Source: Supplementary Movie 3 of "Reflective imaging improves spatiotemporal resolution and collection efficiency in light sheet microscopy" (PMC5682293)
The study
The authors place live samples on mirrored coverslips, so that a dual-objective light-sheet microscope (diSPIM) records four views at once. The views are fused by computer (deconvolution) into one 3D volume. They test the method on cultured cells and C. elegans embryos.

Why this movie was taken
It is a high-speed test on a live, freely moving, late-stage (three-fold) C. elegans embryo, strain AQ2953. The embryo expresses the calcium sensor GCaMP3 (brighter when calcium rises) from the myo-3 promoter, used here to report muscle calcium. Two 0.8 NA objectives, no rolling-shutter slit detection. The greyscale panels show maximum intensity projections of the same deconvolved volume: XY (left) and ZY (right), in the objective's coordinate system. Because these are projections, overlapping or moving parts can also change apparent brightness. One volume (50 planes) every 0.35 s; the printed clock runs from 0.00 to 53.55 s. Scale bar 5 µm.

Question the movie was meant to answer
How does the GCaMP3 signal behave in space and time in the moving embryo, and can it be followed in both views at this imaging speed?

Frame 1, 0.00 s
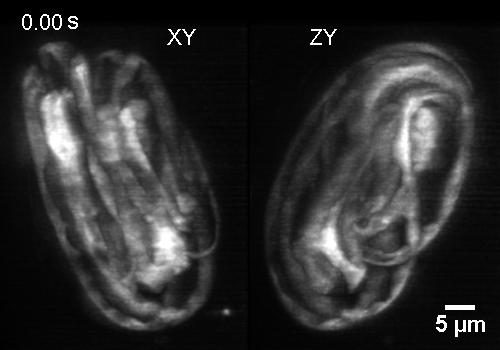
This embryo is a nearly finished worm folded about three times inside its eggshell, so parallel lengths of one body lie side by side and turn back at the shell's ends. Its body-wall muscle cells run in four longitudinal strips beneath the epidermis. From other work, motor neurons and intrinsic activity depolarise these cells, calcium enters through voltage-gated channels such as EGL-19 with added release from internal stores, and actomyosin shortens the cell. Contraction on one side with relaxation opposite bends the body; by this stage, muscle contraction has also helped drive elongation beyond two-fold.

The myo-3 promoter places GCaMP3 in this muscle, so the movie asks whether calcium rises and falls locally as the body bends, sampled every 0.35 s, fast enough to catch slower twitches but perhaps not their onset.

At the start, the muscle is unevenly lit: dim strips trace the folded body in both views, while a few segments are much brighter, including one along an outer fold and another near a turn at the opposite end. These cells probably hold higher calcium, consistent with local rather than body-wide activation. A single frame cannot prove it, because differing sensor expression or overlapping folds in projection could also brighten them.

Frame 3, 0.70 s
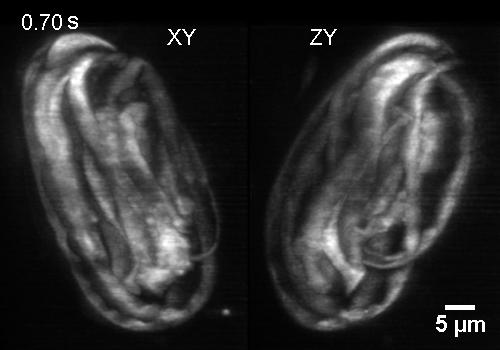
Muscle at one end of the folded body activates and moves while the opposite end stays almost in place, so this is a local movement, not a whole-body twitch. By 0.35 s, the GCaMP3 signal has risen in an arc of muscle capping the fold and at the tip of the neighbouring strip. By 0.70 s, that fold has pushed out against the shell and the strip has curved. ZY brightens at the same end, which makes a calcium rise more likely than chance overlap in one projection.

Meanwhile, the bright outer segment dims and extends toward the turn. Its cells are probably clearing calcium by pumping it out or back into stores, and relaxing as the active muscle pulls them longer, although stretching and rotation could also dilute the signal. This fading argues against high sensor expression alone explaining its initial brightness. The patch near the opposite turn changes much less, so sustained calcium, expression or overlap all remain possible there.

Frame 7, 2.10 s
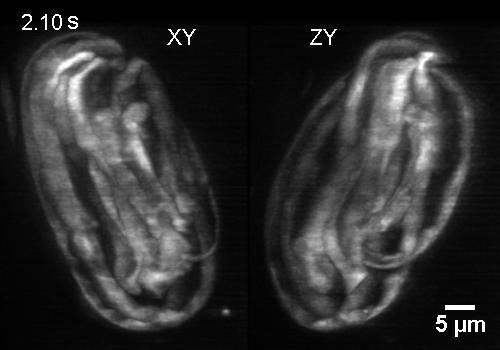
The muscle is passing activity from one set of cells to another as the moved fold settles into a new posture. The arc capping the fold fades steadily after 0.70 s, while two narrow strips just inside it brighten from about 1.40 s. ZY also brightens late at the fold's tip and along a flanking strip. Probably the first cells are repolarising and clearing calcium while neighbouring strips are excited, as expected when bending switches sides. However, the strips also shift and narrow in ZY, so the body is probably rolling too, and edge-on muscle looks brighter in projection.

A short mid-body segment brightens in both views with little displacement, a stronger case for a local calcium rise.

At the opposite end, the bright patch fades gradually in both views while staying nearly in place. This weakens fixed expression or overlap as its main cause and suggests falling calcium. Bleaching alone would not dim these cells while others brighten. GCaMP3's slow off-rate may make the fading lag the true calcium fall.

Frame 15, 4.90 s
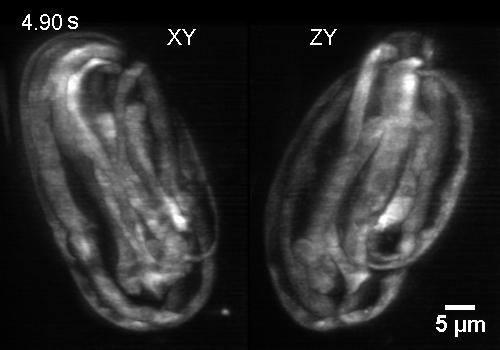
Individual muscle segments are firing and recovering at different times, while one strip inside the fold stays active. The mid-body segment brightens further until about 3.15 s, then fades almost to its neighbours' level by 4.55 s in both views while hardly moving. That rise and fall in place strengthens the case for a calcium transient, with the decay probably reflecting pumping and GCaMP3's slow off-rate.

As it ends, a separate segment nearer the opposite end starts to brighten by 4.55 s and flares by 4.90 s, at matching heights along both views. This abrupt, localised rise suggests fresh excitation rather than calcium spreading between the two sites, since the muscle between them does not light up in sequence.

The inner strip's persistent signal fits sustained contraction holding the bend, although edge-on viewing may contribute. Late in the interval, muscle over the outer fold brightens again and a flanking strip in ZY brightens and extends outward, probably renewed activation combined with continued rolling.

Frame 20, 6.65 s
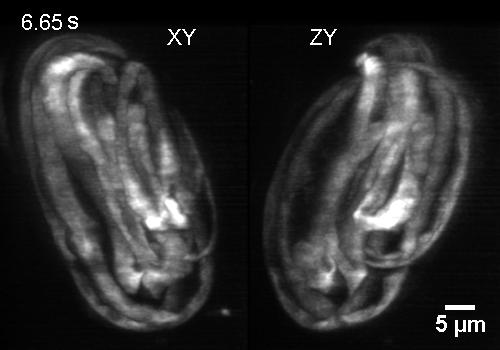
Muscle activity is now recruiting neighbours instead of staying in one segment. The segment that flared at 4.90 s stays bright, and by 5.60 s an adjacent strip has joined it in XY, while in ZY the signal extends into a hook. Both keep brightening to 6.65 s with little displacement, so rising calcium fits better than overlap. At 6.65 s, muscle farther along towards the large fold brightens too. In other work, gap junctions couple body-wall muscles (PMC3793928) and motor neurons drive several cells together; either could explain this stepwise recruitment. Little movement may mean the contraction is nearly isometric, constrained by packed neighbours, or that both sides are contracting together.

A separate small patch near the opposite turn also brightens from 5.60 s at matching height in both views, and is much brighter by 6.65 s. It lies apart from the hook, so this is probably a second, independent or commonly driven excitation.

At the large fold, the outer arc strengthens, mostly from 6.30 s, while the inner strip dims, and the matching tip flares in ZY. This weakens the earlier reading of sustained inner contraction and suggests activity is switching back to the outer arc, although the tip's shape change means rolling may add brightness.

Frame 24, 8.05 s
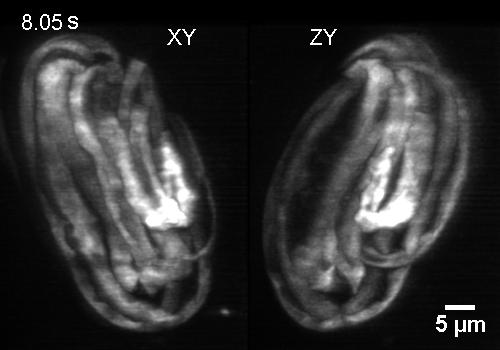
Muscle activation is spreading into a sustained group contraction around the region that flared at 4.90 s. GCaMP3 signal climbs step by step through 8.05 s along the strips leading from it towards the large fold, and the two bright spots merge in XY while both arms of the hook brighten in ZY. The agreement between views and the small displacement favour rising calcium over overlap. Several strips rising together over more than a second suggests shared motor-neuron drive or electrical coupling, with calcium entry outpacing clearance; GCaMP3's slow decay may also let successive twitches add up. The brightest core looks saturated, so its peak cannot be judged.

At the large fold, the outer arc dims and draws back, opening a gap beneath the outermost strip, while the ZY tip dims and blunts. These cells are probably relaxing as the body shifts or rolls. The inner strip stays lit, so the switch to the outer arc suggested earlier was brief or incomplete.

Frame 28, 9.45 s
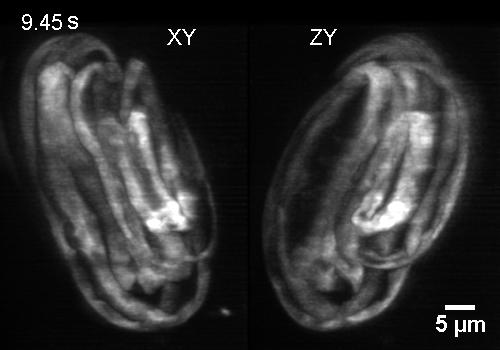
Muscle activity is moving from one arm of the active group to the other, while the cells where the arms meet stay strongly active. The flanking strip that was brightest at 8.05 s fades from about 8.75 s and is much dimmer by 9.45 s in both views. Meanwhile a neighbouring strip brightens, first at its end nearest the large fold at 8.40 s, then along much of its length by 8.75 s. With little displacement and agreement between XY and ZY, opposite calcium changes fit better than rolling.

The new activity probably reflects fresh excitation of a separate cell or cells: it starts away from the bright core, and a dimmer stretch still lies between them in ZY. If the arms are opposing muscle strips, motor circuits could be switching the bend's direction, but their identity is unclear. This revises the earlier "sustained group contraction": cells that rose together now recover separately. At the large fold, the outer arc dims further, consistent with continued relaxation.

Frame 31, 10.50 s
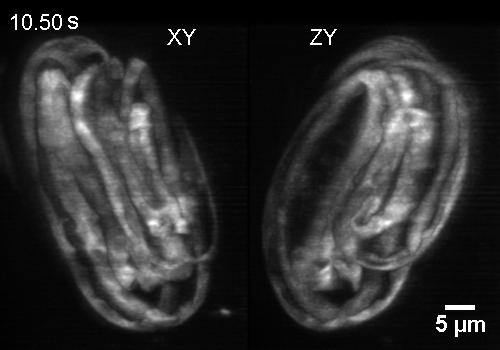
The active muscle group is now recovering together while excitation appears at other sites. Over about a second, GCaMP3 signal falls in the core where the two arms meet and along the strip that lit up at 8.75 s, in both views and almost in place. This fits cells repolarising and clearing calcium, and it ends the core's activity of roughly 4.5 s. The fading strip's end nearest the large fold keeps some signal, and in ZY the top of the neighbouring arm brightens beside it, so recovery is uneven.

Meanwhile, the inner strip near the large fold brightens progressively from 9.80 s, with separate bright spots by 10.50 s; ZY shows a spot at the same height as the upper one. Another patch near the opposite turn also rises by 10.15 s in both views. These distant sites rise almost together, so shared motor-neuron drive or independent intrinsic firing is likelier than calcium spreading between them. The fold moves only slightly, so either activation is weak or packing limits shortening.

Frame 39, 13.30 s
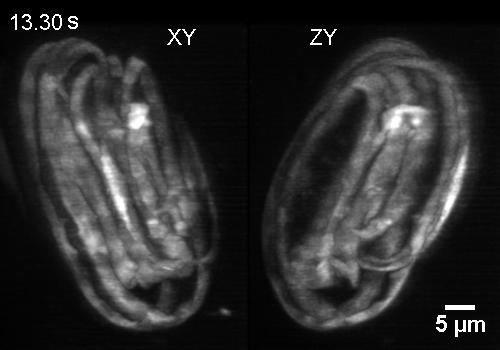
A single muscle cell, or at most a short stretch of one strip, is firing twice in quick succession. A spindle-shaped segment of the inner strip lights up by 11.20 s, just as the whole body makes its largest shift since the first second of the recording. It peaks near 11.90 s, fades through 12.95 s and brightens again at 13.30 s. ZY shows the same sequence at matching height along the body's outer edge, so this part of the "inner" strip actually lies near the shell in depth.

The tapered outline and sharp ends, about 13 µm apart, fit one body-wall muscle cell. The adjoining stretch brightens only modestly, so coupling is probably too weak here to recruit it fully. The dip before the second rise suggests calcium was partly cleared between two excitations. The body shift could contribute to the first brightening, or be partly caused by it, but rolling explains the later dip and second rise poorly because the segment then keeps the same ends.

Meanwhile, the end of the arm nearest the large fold, which had kept some signal, brightens steadily from about 12.25 s in both views, while the former core keeps fading. That arm is being re-excited independently of the core.

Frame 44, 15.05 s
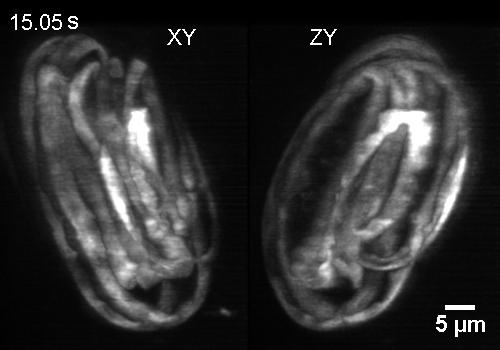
Muscle around the re-excited arm end is switching from a small active spot to strong activity on both arms. GCaMP3 signal spreads from the cap into one arm by 14.00 s, during a brief shift of the body near the large fold, so that first step may be partly movement. By 14.35 s the signal reaches a boundary about 10 µm away, then mainly intensifies through 15.05 s while the boundary holds and the body is nearly still, which favours rising calcium. This suggests one cell, or a few tightly coupled cells, filling with calcium rather than a wave running on down the strip. The other arm brightens later and more weakly, mostly from 14.35 s; saturation hides the peak. Beyond that arm's bright part, a small spot with a thin tail flashes at 14.00 s in both views and is much weaker by 14.35 s.

If the arms are opposing strips, both now appear active, unlike the alternation at 9.45 s. Co-contraction would stiffen this stretch with little bending, but their identity remains unproven.

The spindle-shaped cell dims until 14.35 s, then flares again from 14.70 s to a peak at 15.05 s. A third rise at roughly 1.5 s spacing suggests repetitive firing, from intrinsic excitability or rhythmic motor input.

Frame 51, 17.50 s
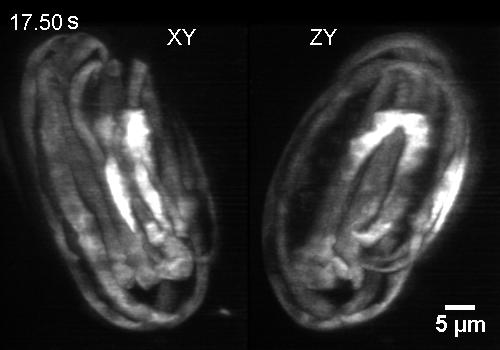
Muscle activity is building up into simultaneous activation of several neighbouring cells, with little bending. In ZY, the weaker arm brightens along its length from about 15.75 s and by 16.80 s matches the cap, ending at a sharp edge. This probably marks a cell boundary where excitation is not passed on. The first arm stays active, but its far end dims by 17.50 s, so the balance may be starting to shift between arms.

The spindle-shaped cell now stays bright, but it still dips slightly at 15.40 s and about 16.45 s between peaks near 15.05, 16.10 and 17.15 s. It is therefore probably still firing repeatedly, now about once a second, so that each rise starts before GCaMP3 has recovered from the last; saturation makes the dips look shallower than they are. From about 16.80 s a parallel strip beside it lights up in XY, while the matching zone along the shell widens in ZY. Shared motor input or gap-junction coupling could recruit this neighbour.

The hook's base, quiet since about 11 s, also starts to brighten from about 16.80 s in both views. A spot near the opposite turn fades after 16.10 s in both views, so activation remains regional. The modest displacement fits co-contraction or packing that limits shortening.

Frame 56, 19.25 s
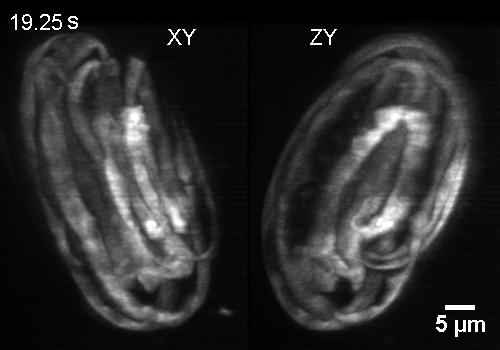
Muscle activity is shifting from the cap and the spindle-shaped cell to muscle at the opposite end of the hooked group. GCaMP3 signal at the hook's base, probably the former core, was already rising when the interval began and climbs steadily through it, spreading into the adjoining strip by 18.90 s. A segment at matching height in XY flares from 18.55 s. This agreement with little displacement suggests renewed calcium entry in cells that had recovered. The base rose for over a second while the cap was still at full brightness, so the two groups were active together before the cap declined, rather than one handing over to the other.

Meanwhile, the spindle-shaped cell fades steadily from about 18.20 s in both views, ending its sustained firing; the strip beyond its tapered tip brightens modestly. The cap and its shorter arm also dim, as expected if clearance now exceeds entry. Along the longer arm, the stretch past the sharp edge brightens slightly while the cap weakens. That edge could therefore be a weakly coupled or delayed boundary rather than a complete block, although separate motor input could also explain the late rise. The little displacement suggests that opposing or tightly packed muscle still limits shortening.

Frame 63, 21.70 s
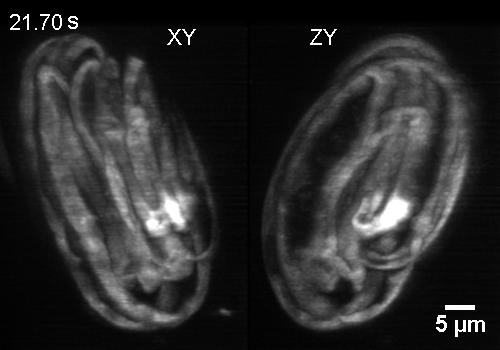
Muscle at the hook's base is now the dominant active group, while the cap and both its arms recover. GCaMP3 signal at the base climbs through 21.70 s in both views and almost in place, and the hook's short limb brightens late as the two matching XY spots join. Calcium entry there probably outpaces clearance, with neighbours recruited by shared motor input or gap junctions; saturation hides the peak.

The cap fades steadily, and most of the longer arm's brightness is gone by 21.00 s. Before that, the small spot with a thin tail that flashed beyond this arm at 14.00 s lights up again from 19.60 to 20.30 s, then fades. It appears at matching height in both views while the body is nearly still, so brief activity in the tapered end of a muscle cell fits better than muscle turning edge-on. The spindle-shaped cell keeps dimming.

As the arms fade, muscle near the large fold shifts into a sharper bend, visible in both views by 21.00 s. Relaxation of the cap and arms may have freed this stretch to move, but the timing alone cannot show that.

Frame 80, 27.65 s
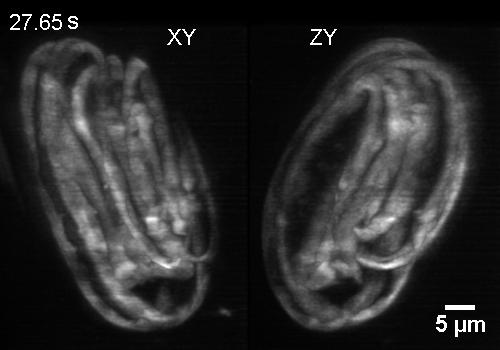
The active muscle group at the hook's base recruits its neighbour, holds for about 3 s, then recovers as a unit. By 22.75 s GCaMP3 signal fills the short limb for roughly 10 µm in both views, then stays nearly unchanged through 25.55 s. Sustained depolarisation or closely spaced twitches probably keep calcium entry matched to clearance, although saturation could hide smaller fluctuations. Between 25.55 and 26.60 s the limb loses most of its signal while the base fades more slowly, and both are dim by 27.65 s. This near-joint decline suggests loss of shared motor drive or repolarisation of coupled cells.

While the group is still fully active, muscle near the former cap starts to brighten again from about 24.15 s in ZY, with a strip near the large fold in XY, and both peak near 26.60 s. Activity therefore overlaps between sites instead of waiting for the first group to relax.

At the opposite turn, the gap widens from about 25.90 s, and by 27.65 s muscle has shifted and a thin arc brightens in both views. The body was stillest at 24.15–24.85 s, during the hold, which would fit bracing by co-contraction. It also stayed fairly still until 27.30 s, after the signal had fallen, so the link remains weak. The arc may be freshly active muscle, but stretching or rolling edge-on could also sharpen it.

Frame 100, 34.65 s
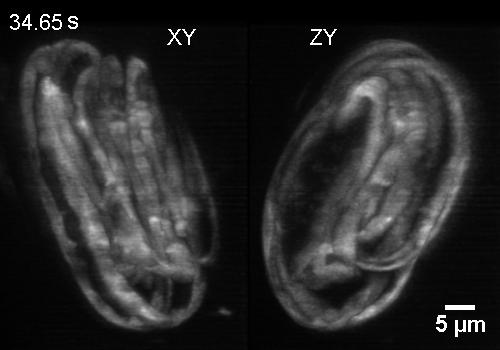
Muscle capping an inner turn near the large fold fires twice while the hook's base stays comparatively quiet. The interval opens with a body-wide shift at 28.00 s, one of the largest so far, which leaves this turn nearer the large fold. Its GCaMP3 signal then rises in two steps, at about 29.40 and 31.15 s, fades through 33.60 s and returns by 34.65 s. The matching strip tip in XY follows the same sequence. That tip is drawn back and blunt when bright but longer and tapered when dim, as expected if calcium drives shortening and clearance lets the muscle lengthen. Shortening could also concentrate the sensor, and folding could add overlap, so not all the brightening need be calcium.

A neighbouring spot, seen at matching height in both views, brightens between the cap's steps at 30.10–30.45 s and again at 32.20 s, stays raised as the cap falls, and dims as the cap returns. This suggests alternating activation, although the body's sliding leaves it uncertain.

At the opposite turn, the thin arc loses most of its signal by 30.10 s, and thin strips cross the gap by 34.65 s. The arc's earlier brightness was therefore transient, from calcium, rolling or both.

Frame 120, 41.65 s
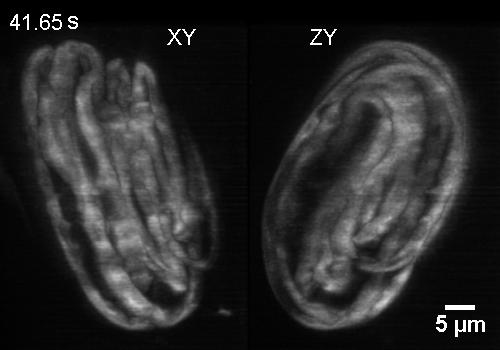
Muscle activity passes gradually from the cells capping the inner turn to neighbouring muscle, and then both recover as the body slides. The cap's second rise weakens at 35.70 s but stays clearly lit until about 36.75 s. GCaMP3 signal in the neighbouring muscle is already climbing from about 36.05 s and peaks near 39.20 s, while a strip in XY brightens at matching height. The two are therefore active together for roughly a second. This overlapping handover strengthens the alternation suggested earlier. Switching motor input probably drives it, although the two need not be opposing strips of one bend.

By 40.60 s the neighbour has dimmed, and in one sudden body-wide shift the formerly blunt strip in XY lengthens into the space at the large fold. Movement here follows falling calcium, as if relaxation released a braced stretch, though a push from elsewhere could also move it.

At the opposite turn, a thin arc flares in both views by 37.10 s, peaks near 37.45 s and is back near its starting level by 38.85 s. This rise and fall lasts under 2 s and the arc stays thin, which favours a calcium transient, although the turn was shifting slightly as it began. A segment beyond it then brightens, so activity remains local.

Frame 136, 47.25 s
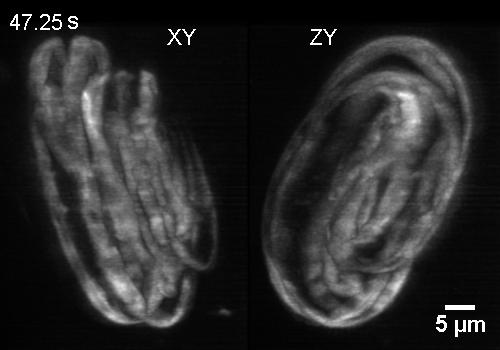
Muscle on one limb of the inner turn is being re-excited, and this time its activation comes with movement. Its GCaMP3 signal rises by 42.70 s, dips at 43.40 s, then climbs through 45.50 s as the cap joins in. By 47.25 s the cap has dimmed, leaving a short, intense stretch on the limb; a strip at matching height in XY brightens too, supporting a calcium rise. The cells probably share motor drive but recover separately, although shortening or edge-on viewing could sharpen the final peak.

At the opposite turn, the thin arc seen earlier only flickers at about 44.10–44.45 s. A different strip, lying against the very end of the shell several micrometres beyond it, brightens instead. It rises from 44.10 s, peaks near 45 s and again at 46.20 s in both views, then partly fades. Its first peak comes while the turn is fairly still, so calcium entry is likely; the second coincides with movement and could include rolling. Excitation here has thus moved to neighbouring muscle rather than repeating in the same arc.

Between 46.20 and 47.25 s the inner turn draws back from the large fold, opening a gap, while muscle near the hook's base rearranges. Shortening of the active limb could pull the turn back as the outer strip relaxes, so the earlier link between movement and relaxation is not a general rule.

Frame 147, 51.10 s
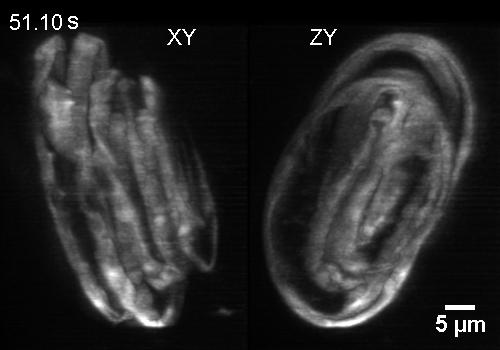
Muscle on the inner turn's active limb is recovering while excitation rises near the large fold and again at the opposite turn. The limb's GCaMP3 signal falls through 49.70 s and is mostly gone by 50.40 s in both views. In XY the matching strip widens from a thin line into a broader band as it dims, so calcium clearance, relaxation and some rolling probably all contribute; part of the earlier sharp peak may have been edge-on viewing.

A patch beside the large fold brightens from 47.95 s and broadens by 51.10 s, but ZY has no clear counterpart, so overlap remains possible. At the opposite turn, muscle in the arc and adjoining strip flares by 51.10 s, with ZY brightening along the same end, which supports renewed excitation.

Meanwhile, an inner length of body gradually draws away from that turn and its end crumples, opening a gap in ZY. Shortening elsewhere may pull it, or neighbours may push it; its own signal stays modest, arguing against strong local contraction.

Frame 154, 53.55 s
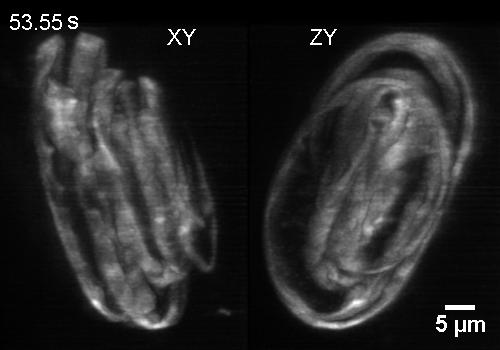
Muscle at the opposite turn is recovering while cells at the inner turn and its adjoining limb become active again. The strip beside the arc loses much of its GCaMP3 signal by 52.50 s in both views, probably as calcium is cleared, but a short spot there stays bright and sharpens. Recovery therefore differs between neighbouring stretches, although edge-on viewing may help the spot persist.

In ZY, a limb segment brightens by 52.50 s and flares by 52.85 s, while the cap's flank strengthens more gradually. A narrow strip in XY brightens at the limb segment's height, and the patch beside the large fold intensifies at the cap's height. With little displacement, renewed calcium entry fits better than rolling. The patch's possible ZY counterpart makes the earlier overlap explanation less likely, though matching height alone cannot prove identity.

The recording ends with activity still local and switching between sites over roughly a second, slow enough to follow in both views, although overlap leaves some cell identities uncertain.

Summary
The folded embryo moves with body-wall muscle. From other work, depolarisation admits calcium and actomyosin shortens the cell; pumping then clears calcium and the cell relaxes. Here, GCaMP3 signal rose and fell locally, never across the whole body at once. An arc at the large fold brightened as that fold moved (0.35–0.70 s). A group farther along flared at 4.90 s, recruited neighbours through 8.05 s, shifted between its two arms by 9.45 s and then faded by 10.50 s. A spindle-shaped segment, probably one cell about 13 µm long, lit up during a body-wide shift at 11.20 s and fired repeatedly, at intervals of about 1–1.7 s, until about 18.20 s. A cap and its arms intensified from 14.00 s. The hook's base rose from about 16.80 s, while the cap was still active, and held at about 22.75–25.55 s before fading. Later signals were mostly weaker: an inner turn, its neighbour and its limb took turns with some overlap (31.15–45.50 s), and different strips at the opposite turn flared (37.45, 45–46.20, 50.75 s). Shared motor drive, coupling and intrinsic firing could all contribute. In other work on late-stage embryos, mature movement needs synaptic transmission, but small movements persist without it, probably from spontaneous muscle contractions (PMC9448323).

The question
The movie answers it partly. GCaMP3 signal is patchy, switches between sites over roughly a second, and sometimes persists for several seconds. Many changes can be followed in both views at 0.35 s per volume: the bright group at 8.05 s, the spindle-shaped segment and cap at 15.05 s, and the opposite turn at 53.55 s. The spindle-shaped segment's successive rises and dips agree closely in XY and ZY. Changes with little displacement and matching height are the best evidence for calcium transients. Sliding and rolling make other changes ambiguous, as at 11.20, 14.00 and 34.65 s, and overlap obscures cell identity. Several onsets fall within one or two volumes, the brightest peaks are saturated, and GCaMP3's slow decay blurs rapid twitches.

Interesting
1. Excitation stopped at sharp edges: the cap's signal held a boundary about 10 µm away from 14.35 s until about 17.15 s, and the spindle-shaped segment kept the same ends through repeated flares with only modest neighbour brightening. This could reflect cell borders with weak electrical coupling. Moderately sure of the edges, unsure of the cause; test with a membrane marker and gap-junction mutants. Six innexins, including UNC-9, contribute to coupling of this muscle (PMC3793928), so *unc-9* alone may be insufficient.

2. Strong activation often brought little movement (8.05, 15.05 s), and the body was stillest while the hook's base was held active (24.15–24.85 s). Opposing muscles may co-contract and brace the body. However, across the whole recording movement showed no clear relation to the amount of very bright muscle, and large shifts came with rising signal (11.20 s), falling signal (40.60 s) and a mixture (46.90–47.25 s). Low confidence; test by computationally straightening the 3D body and tracking identified muscle strips with a calcium-insensitive reference.

3. The brightest flares almost disappeared after about 28 s, yet the embryo moved about as much as before, so this was not simply a quieter motor state. The dim muscle background fell by only about a tenth, too little for bleaching alone to remove the flares. Movement may have continued with weaker calcium signals, or the flaring cells may have stopped by chance or under light exposure; the companion recording at 0.6 s per volume also lost most of its brightest signal over minutes, with a slower overall dimming. Sure of the trend, unsure of the cause; test with longer recordings, varied light dose, a reference fluorophore, and calcium imaging in *unc-13* mutants to separate synaptic drive from intrinsic firing.

